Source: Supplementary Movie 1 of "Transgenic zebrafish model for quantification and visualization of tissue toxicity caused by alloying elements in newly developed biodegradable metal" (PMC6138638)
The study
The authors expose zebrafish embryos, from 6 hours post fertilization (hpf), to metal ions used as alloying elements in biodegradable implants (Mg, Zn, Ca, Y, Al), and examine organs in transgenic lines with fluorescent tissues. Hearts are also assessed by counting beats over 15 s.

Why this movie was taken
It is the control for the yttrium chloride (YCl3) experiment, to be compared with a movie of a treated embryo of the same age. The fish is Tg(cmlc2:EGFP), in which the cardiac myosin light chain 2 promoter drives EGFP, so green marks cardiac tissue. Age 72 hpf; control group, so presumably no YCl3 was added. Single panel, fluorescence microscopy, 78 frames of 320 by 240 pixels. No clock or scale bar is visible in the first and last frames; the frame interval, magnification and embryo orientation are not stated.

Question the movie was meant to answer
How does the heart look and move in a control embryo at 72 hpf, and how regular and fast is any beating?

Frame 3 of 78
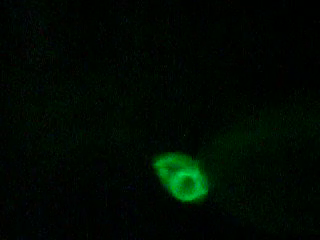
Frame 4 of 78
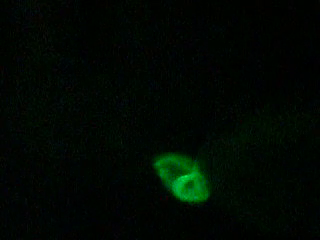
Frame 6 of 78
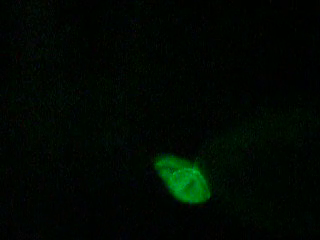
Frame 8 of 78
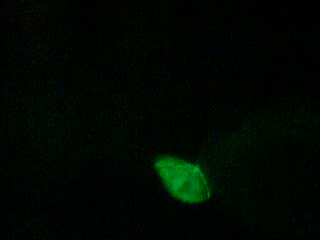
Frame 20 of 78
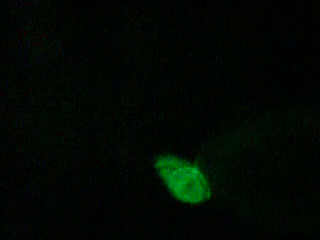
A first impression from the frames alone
The neighbour opens in one step but never shows a fast squeeze of its own. Seen: in every beat the large chamber collapses abruptly into an intense ring. The neighbour's wall jumps outward at that moment, then drifts back over about four to five frames. In the kymograph this return is a smooth ramp with no second step, and the neighbour never becomes a thick, intense ring. Known: atrium and ventricle each contract actively, in sequence. Inference: if the neighbour is the ventricle, its contraction is slow in this view, hidden behind the large chamber, or directed along the line of sight. Otherwise much of its visible closing is passive covering by the refilling chamber. This is the main weakness in reading the motion as two alternating pumps.

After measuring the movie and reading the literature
Front heart chamber closes late and gradually, ordinarily
In this healthy 3-day-old zebrafish heart the front chamber, most likely the ventricle, opens quickly and has no one-frame snap of its own, but in all ten beats measured it narrows in a distinct event two frames after it opens, as expected of an ordinary two-chamber heart.

A 72-hpf zebrafish heart has two chambers that should contract in turn. The first reader saw the yolk-side chamber snap into a bright ring while its neighbour opened abruptly and only drifted closed, and wondered whether the neighbour's closing was slow, hidden or passive.

What speaks for that description comes first. The neighbour has no one-frame snap: a simulated snap would put 68-76% of its closing in one frame, and 49% is measured. Its upper wall alone returns like a ramp, at most 1.8 px/frame after going out at 3.2. Its interior brightens smoothly and it never becomes an intense ring.

What does not hold is that there is no second event. The original kymograph line follows mainly the upper wall and the advancing border of the refilling chamber. Across the whole neighbour, wall to wall, width closes at up to 3.1 px/frame against 3.4 for opening. In 10 of 10 complete beats the fastest closing comes exactly two frames after the fastest opening, at the same phase in 15 of 15 measurement settings. It starts slowly, peaks 0.18 cycle after the widest point, then slows. It is more concentrated than a linear ramp and narrowly more than a cosine ramp, in 4 of 4 hearts at 72 hpf. The statistic alone also fits an exponential decay; only the delayed peak argues against that, clearly in 2 of 4 hearts. In movie 3 the neighbour opens slowly and shuts faster, so the asymmetry itself holds in 3 of 4. At 148 hpf, movie 5 shows plain alternation; movie 6 was only viewed.

Seen, then, is an outer outline that narrows while the other chamber refills. Covering may explain the brightness ramp but not that narrowing. Inferred is that it is ventricular contraction: chamber identity rests on the lateral pose, and active force needs calcium or voltage imaging. Passive recoil is not excluded.

The first reader's hedged interpretation is therefore partly supported: the closing is slower than the atrial snap and partly hidden, but not merely covering. The source paper reports beat counts only. The biology is known: at 3 dpf, volumetric imaging shows fast ventricular motion in diastole and steady flow in systole, and at 48-52 hpf the two chambers' areas mirror each other. What remains is a practical caution: one kymograph line can miss ventricular narrowing where chambers overlap.

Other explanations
1) Passive covering by the refilling chamber as the whole story: fits the interior brightness ramp and the rising bright border; does not fit the inward outer outline. 5%.
2) Passive elastic emptying or atrioventricular-plane recoil: an exponential decay fits the fastest-frame fraction in main and movies 2 and 4, and at the edge in movie 3. The slow start and delayed peak argue against it in main and movie 2, not in movies 3 and 4. Not excluded. 10%.
3) Rotation or out-of-plane rocking: translation along the cut cancels in the width, rotation does not; untested. Recurrence in 4 of 4 hearts in different poses argues against it. 4%.
4) Sampling or display artefact: no duplicate frames, same lag in 10 of 10 beats. 1%.
Separate question, chamber identity reversed: about 10%; the narrowing would still be there, but it would be atrial.

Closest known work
Nearest: PMC8284633 (opened at matching passages), cmlc2:GFP hearts imaged at 200 volumes per second; at 3 dpf rapid ventricular wall motion and fast flow in diastole, steady flow in systole. Same: stage, reporter, fast filling and slower emptying. Differs: three-dimensional, with blood flow. What is left as new: nothing biological, only the caution about single-line kymographs in overlapping hearts.
PMC6826023 (opened at passages): light-sheet myl7:GFP at 48-52 hpf, mirror-image atrial and ventricular area. Differs: younger, segmented sections.
PMC3751826 (opened at passages): atrial then ventricular contraction as successive events, filmed at 20 fps. Differs: endocardial reporter and simulation.
PMC13157250 (opened): cardiac voltage imaging with contraction blocked; not a test of this motion.

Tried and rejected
My first draft said the refutation criterion (an abrupt second step) was met; the added shape nulls show it is met only in part: a delayed event, but no one-frame step. The linear-ramp null of a check was too easy to beat, so cosine, exponential and step shapes were added; the step case also shows that the method can detect a snap.
A harmonic 'motion energy' bump at phase 0.44 was dropped as possible ringing: raw frame differences show only a shoulder. Single wall edges were replaced by width because left and bottom edges shift together. Interior brightness was rejected as a contraction measure because of overlap. Movie 5 phase reconstruction failed. First script had a syntax error.

